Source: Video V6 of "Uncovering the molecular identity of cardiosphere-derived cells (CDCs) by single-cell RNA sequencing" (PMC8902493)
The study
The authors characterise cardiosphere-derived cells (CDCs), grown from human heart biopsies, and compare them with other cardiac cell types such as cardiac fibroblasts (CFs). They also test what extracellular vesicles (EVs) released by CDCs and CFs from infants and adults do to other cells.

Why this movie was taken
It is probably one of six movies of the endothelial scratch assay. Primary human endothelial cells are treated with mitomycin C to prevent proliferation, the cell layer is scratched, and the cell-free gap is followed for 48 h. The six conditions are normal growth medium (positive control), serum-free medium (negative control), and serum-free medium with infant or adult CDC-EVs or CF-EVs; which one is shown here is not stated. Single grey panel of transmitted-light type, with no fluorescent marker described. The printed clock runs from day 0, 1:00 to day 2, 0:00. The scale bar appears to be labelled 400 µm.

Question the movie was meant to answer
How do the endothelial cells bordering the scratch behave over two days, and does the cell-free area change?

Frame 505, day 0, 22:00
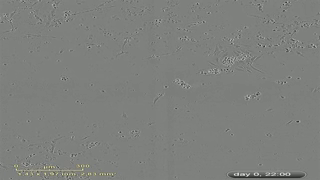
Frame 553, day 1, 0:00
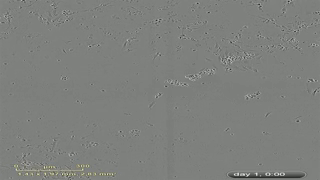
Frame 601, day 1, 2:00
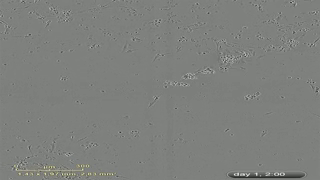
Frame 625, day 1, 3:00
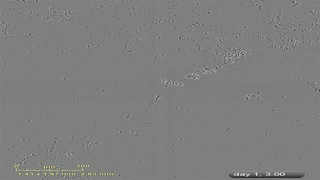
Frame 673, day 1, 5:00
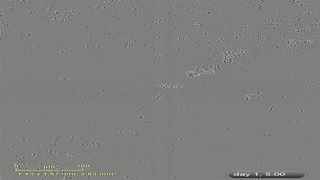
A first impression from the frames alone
Independent cell groups briefly line up into one oblique, interrupted bridge across much of the scratch, which then collapses. Seen: around day 1, 0:00-3:00 the core, string, mid-gap row and spindle pair lie roughly along one diagonal. The pair's long axis follows that diagonal, and a thin strand joins string to row at 3:00. By 5:00 the strand is gone and the string has drawn back toward the core. Inference: groups of apparently different origin should have no reason to share an axis unless mechanical contact, a thin invisible matrix or cell strand, or secreted cues link them. It resembles early endothelial cord assembly rather than sheet migration. With only four groups, chance alignment is possible.

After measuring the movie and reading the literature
Cell bridge is mostly clumps that landed nearby
A dotted line of cell clumps that seems to bridge a scratch in a vessel-lining cell layer was, in this one well, built mainly from pieces that each appeared within an hour, most likely floating clumps landing, and two neighbours then touched briefly and parted.

First, what could not be tested: no movie repeats this condition, hourly single-plane images cannot show a clump in flight or strand recoil, and there is no stain for hidden matrix. Everything below is one event in one well.

By the legend list this is V6, endothelial scratch with adult fibroblast vesicles, imaged hourly. The display is stretched: the printed field is 1.43 x 1.97 mm and the paper's panels are portrait. Measurements use corrected micrometres.

The picture the first reader described is there. Around day 1, 0:00-3:00, a clump's core, a string, a short row of rounded cells and a spindle pair lie along one oblique line, and a thin strand joins string to row in one hourly image, 3:00. String and row then part: the gap is 33 um at 2:00, 51 at 3:00 and 109 at 6:00.

The story attached to it is not supported. The line-up is not brief: the four centroids fit within 12 um in the first image that holds the row, within 9-20 um in the supposed bridge, and within 1-12 um in the ten later images measured from 5:00 on. The axes agree only in part: core, string and pair lie within about 28 degrees of the line, while the row crosses it. Random placement matches in about 5% of trials if row and pair are free and 15-18% if only the row is. That is borderline, for a line chosen after looking.

The pieces have a simpler origin. Four of five appear within one hourly interval; the string piece is ambiguous. When the row appears, its neighbours lose almost no area, and when a further clump appears between string and row at 23:00, total area rises by about 9,000 um2. In that hour the gap falls from 102 to 16 um. I infer that clumps settled from the medium. This well had four landings above 5,000 um2; three other endothelial wells and one fibroblast well had none, although smaller events occur there and the size cut was chosen afterwards.

What remains biological is modest: a newly arrived clump touches its neighbours, joins the string and is drawn toward the core, while the row turns horizontal. Whether the strand carried load is untested.

The paper reports only cell-free area in the text, Fig 5 and Fig S14. The nearest opened paper describes touch-and-retract contacts and bridging between endothelial groups on compliant gels. Nothing here is clearly new. The practical lesson, an inference, is that settled clumps may affect cell-free area in such wells.

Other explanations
1. Long-range mechanical, matrix or chemical cue aligning the groups (about 7%). For: centroids within 20 um of a line; core, string and pair roughly point along it; random placement matches in only about 5% when row and pair are both free. Against: alignment exists on the row's arrival and does not improve; the row crosses the line; 15-18% when only the row is free. The decisive tests (matrix or actin staining, replicate wells) cannot be run.
2. Early endothelial cord assembly (about 7%). For: the string lengthens, one strand, spindle cells. Against: the closing of the gap coincides with a clump appearing in one hour; the strand is seen in 1 hourly image; no network follows; no gel is described in the methods passage read.
3. Local load-bearing link between string and row at about 2:00-4:00, which is compatible with the best explanation (cannot tell, about 40%). For: both sides draw back. Against: widening (33 to 51 um) began while the strand was visible and continued gradually; recoil cannot be tested hourly.
4. Intermediate clump crawled from the string in under 1 h (about 10%). Against: total area rises by about 9,000 um2.
5. Pure display or compression artefact (under 3%): the clumps are far above background and persist, although the stretched display distorts shape.

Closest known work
Nearest: PMC4133044 (opened). Model plus bovine endothelial cultures on compliant gels; cells touch and retract, and strain bridges link two groups across a gap. Same: transient contact and bridging between endothelial groups. Differs: compliant matrix, bridge made by cells, no landing clumps; it says such restructuring was not observed in HUVEC cultures.
PMC8124513 (opened): floating cells from adherent cancer lines re-attach when replated. Same: settling from suspension. Differs: cancer lines, no scratch.
PMC6779758 (opened): HUVEC and HMVEC aggregates sprout in fibrin gel. Differs: 3D gel.
PMC6718675 (opened): aims for little cellular debris in the scratch gap. Differs: no debris forming a line.
PMC2528254 (not opened): network-growth model.
Left as new: nothing beyond one example of clumps settling in a line in a scratch gap.

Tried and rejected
Collinearity by hour: no improvement in the claimed window. Shared long axes: fails for the row, holds roughly for the other three. Sudden recoil: not resolvable, parting is gradual. Landing detector on four other scratch movies: none above 5,000 um2, though 2, 9, 0 and 25 smaller events, mostly later and probably including migrating cells, so the detector is not specific below that size; the 5,000 um2 cut was set after seeing the data, and gap areas differ (1.71 mm2 here against 0.58-2.02). First high-gain view saturated, replaced by checks. Autocorrelation for aspect ratio was uninformative. Centroids and angles come from hand-seeded regions; differences of about 10 um should not be over-read.

